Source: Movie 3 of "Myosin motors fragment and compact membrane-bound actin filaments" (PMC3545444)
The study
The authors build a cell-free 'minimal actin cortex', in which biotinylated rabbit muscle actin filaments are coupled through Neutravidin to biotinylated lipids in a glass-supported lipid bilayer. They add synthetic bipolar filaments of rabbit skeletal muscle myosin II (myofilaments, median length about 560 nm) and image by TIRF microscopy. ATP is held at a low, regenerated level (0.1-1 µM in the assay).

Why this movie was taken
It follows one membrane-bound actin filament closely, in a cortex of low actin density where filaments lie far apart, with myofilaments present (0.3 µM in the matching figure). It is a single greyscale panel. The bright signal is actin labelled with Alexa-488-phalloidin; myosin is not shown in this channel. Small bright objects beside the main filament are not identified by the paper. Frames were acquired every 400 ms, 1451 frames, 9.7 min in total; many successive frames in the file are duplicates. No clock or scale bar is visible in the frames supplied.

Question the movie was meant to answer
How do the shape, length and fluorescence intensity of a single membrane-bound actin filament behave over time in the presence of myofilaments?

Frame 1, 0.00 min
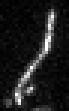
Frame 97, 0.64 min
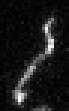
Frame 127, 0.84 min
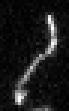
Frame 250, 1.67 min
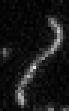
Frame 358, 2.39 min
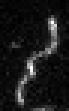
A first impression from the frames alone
Actin brightness may depend on filament orientation, so part of the intensity signal may be dipole alignment rather than stacking or compaction. Seen: the same actin often looks bright when it runs along the long axis of the field and dim when it runs across it. The near-horizontal stretch below the bend is dim at 0.64, 1.10 and 2.49 min, while the steep segments on either side are bright, including the kink segment at 2.39-2.87 min. The outer arm dims as it swings flat (6.65-7.48 min). The freed fragment is bright when upright (8.03, 8.59, 8.90, 9.70 min) and faint when flat (7.67, 9.14, 9.42 min). The rod dims as it tilts flatter after 8.59 min. Established: phalloidin-bound dyes can be ordered on actin, and laser TIRF excitation is often polarised, so emission can vary with filament angle. Inference: some 'dim necks', the apparent late break and part of the kink brightening could be orientation effects. The notes did not consider this. It does not explain everything: the steep lower end is often only moderately bright, and the large rises at 3.33-3.47, 5.22 and 8.46 min without comparable rotation still need overlap.

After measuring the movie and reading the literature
Actin brightness depends on which way filaments point
In this recording actin looks roughly two to three times brighter when it runs up-down than when it runs left-right, probably because its dye molecules line up with the filament and the light is polarised, but this does not account for the brightening seen after the filament breaks.

What could not be tested comes first: no movie with rotated or depolarised light exists, so the cause below is inferred. Nor does every recording show the effect.

The first reader suspected that actin here brightens and dims with the direction it points. In this recording it does. Before the break, signal summed across the filament is 209 where it runs at 22-45 degrees from horizontal and about 370-380 near vertical, with no change in width. The freed fragment is the clearest case. Movie 3 is an unrotated crop of Movie 2, where the fragment can be followed without the crop edge: as it turns from 52 to 8 to 118 degrees, its total signal goes 1107, 529, 1128. Over 54 frames the flat and steep medians are 531 and 1394. Blur would keep the total and widen the object; neither happens.

It belongs to the field, not only to this filament. In Movie 2, 47 of 55 steep pieces are brighter than the median and 54 of 66 flat ones dimmer; the axis stays vertical for 25 minutes. At the first frame 23 of 28 bent pieces show it within themselves, and synthetic filaments without the effect return none. But Movie 2 and 3 are one experiment. The separate Movie 1 shows it weakly, with a defined axis at one of five times, and Movie 4's single filament does not show it.

The likely cause is ordinary optics. Alexa 488 on phalloidin lies on average along actin, and polarised light then favours one direction; this bias is published for labelled fibres.

What does it do to the biology? The dim stretch below the bend is nearly as bright as the upper arm once corrected, 234 against 254. The kink keeps about half its excess, in 24 of 25 frames. The late rod dims somewhat less than its tilt predicts, 1.18 against 1.26. After the break, the bright and dim parts lie at nearly the same angle, and their ratio of 2.18 falls only to about 2.1; it stays above 1.4 in 46 of 48 frames. Movie 4's actin signal rises nearly threefold at nearly constant angle. Overlap or compaction is still needed.

So the observation is right, the mechanism probable, and the threat to the published conclusion small. The passages and Figures 1-3 examined do not mention the effect, although it is as large as the step they measure. It is a useful caution and a new instance of a known effect.

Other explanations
1. Motion blur or defocus of flat, mobile pieces (about 3% for the main effect). Blur preserves summed signal and widens the piece; the fragment's signal falls about 2.6-fold with no larger width.
2. Camera, optical or display anisotropy, or tracing bias (about 4%). Equal widths, the transposed image and synthetic fields argue against; display clipping can change the depth of the effect but not create an axis.
3. Vertical filaments more often bundled (about 2% as the whole cause). Does not explain reversible dimming of one object.
4. Patchy phalloidin labelling, as in PMC12305204 (about 2%). Adds scatter; no reason to follow a laboratory axis.
5. The fragment leaves the evanescent field when flat. Not excluded as a contribution to its larger swing (m about 0.5 against 0.4; it also looks shorter when flat: 1.96 against 2.49 px).
6. Orientation as the whole cause of post-break brightening (under 3%). Ratio stays about 2.1 after correction, above 1.4 in 46 of 48 frames. In Movie 4's one example, actin signal at the myofilament rises from 2744 to about 7400-7900 with local angle 69-89 deg, though that rise is not monotonic (5811 at frame 521).

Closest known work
Nearest: PMC11987583 (opened in passages): fluorescently labelled fibres, including actin with Alexa 488 phalloidin in fixed cells, show polarised emission, and polarised excitation biases fibre-alignment analysis. Same: dye, effect, warning. Differs: alignment statistics, not intensity per length of a turning filament, and no myosin compaction reading.
PMC8758668 (opened in passages): single reconstituted filaments with AF488-phalloidin; dyes lie along the filament with about 20 deg tilt and 85-90 deg wobble. Same dye and preparation type; a deliberate polarisation method.
PMC6795901 (opened in passages): ensemble AF488 dipoles approximately parallel to actin, followed in gliding fragments. Same physics, different purpose.
PMC12305204 (opened, keyword search only): mottled phalloidin labelling; source of a rival.
PMC5429089 (opened, keyword search only): the group's later cortex paper; no match for polarisation.
LEFT AS NEW: only that this effect is present, and how large it is, in this data set, and which of the movie's brightness changes it does and does not explain.

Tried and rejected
A first ridge trace of Movie 3 accepted noise and gave m = 0.65-0.77; replaced. That run's mid-movie and late traces mixed overlapped actin with noise: late r = -0.02 with an undefined axis. The filtered mid-movie trace gave axis 75 [64-84] and m = 0.47, off the vertical, in a period with overlapped and splayed actin. The first fragment test rejected every frame at the crop edge; repeated in uncropped Movie 2. Ridge contrast gave only m = 0.20-0.22 in Movie 2 and 0.06-0.15 in Movie 1; summed-intensity tracing of Movie 1 gave 0.08-0.20, significant with a defined axis at one of five times. Ridge contrast in Movie 5 myosin gave one frame with m = 0.33 along the horizontal, unstable between frames. Movie 4 re-trace failed.

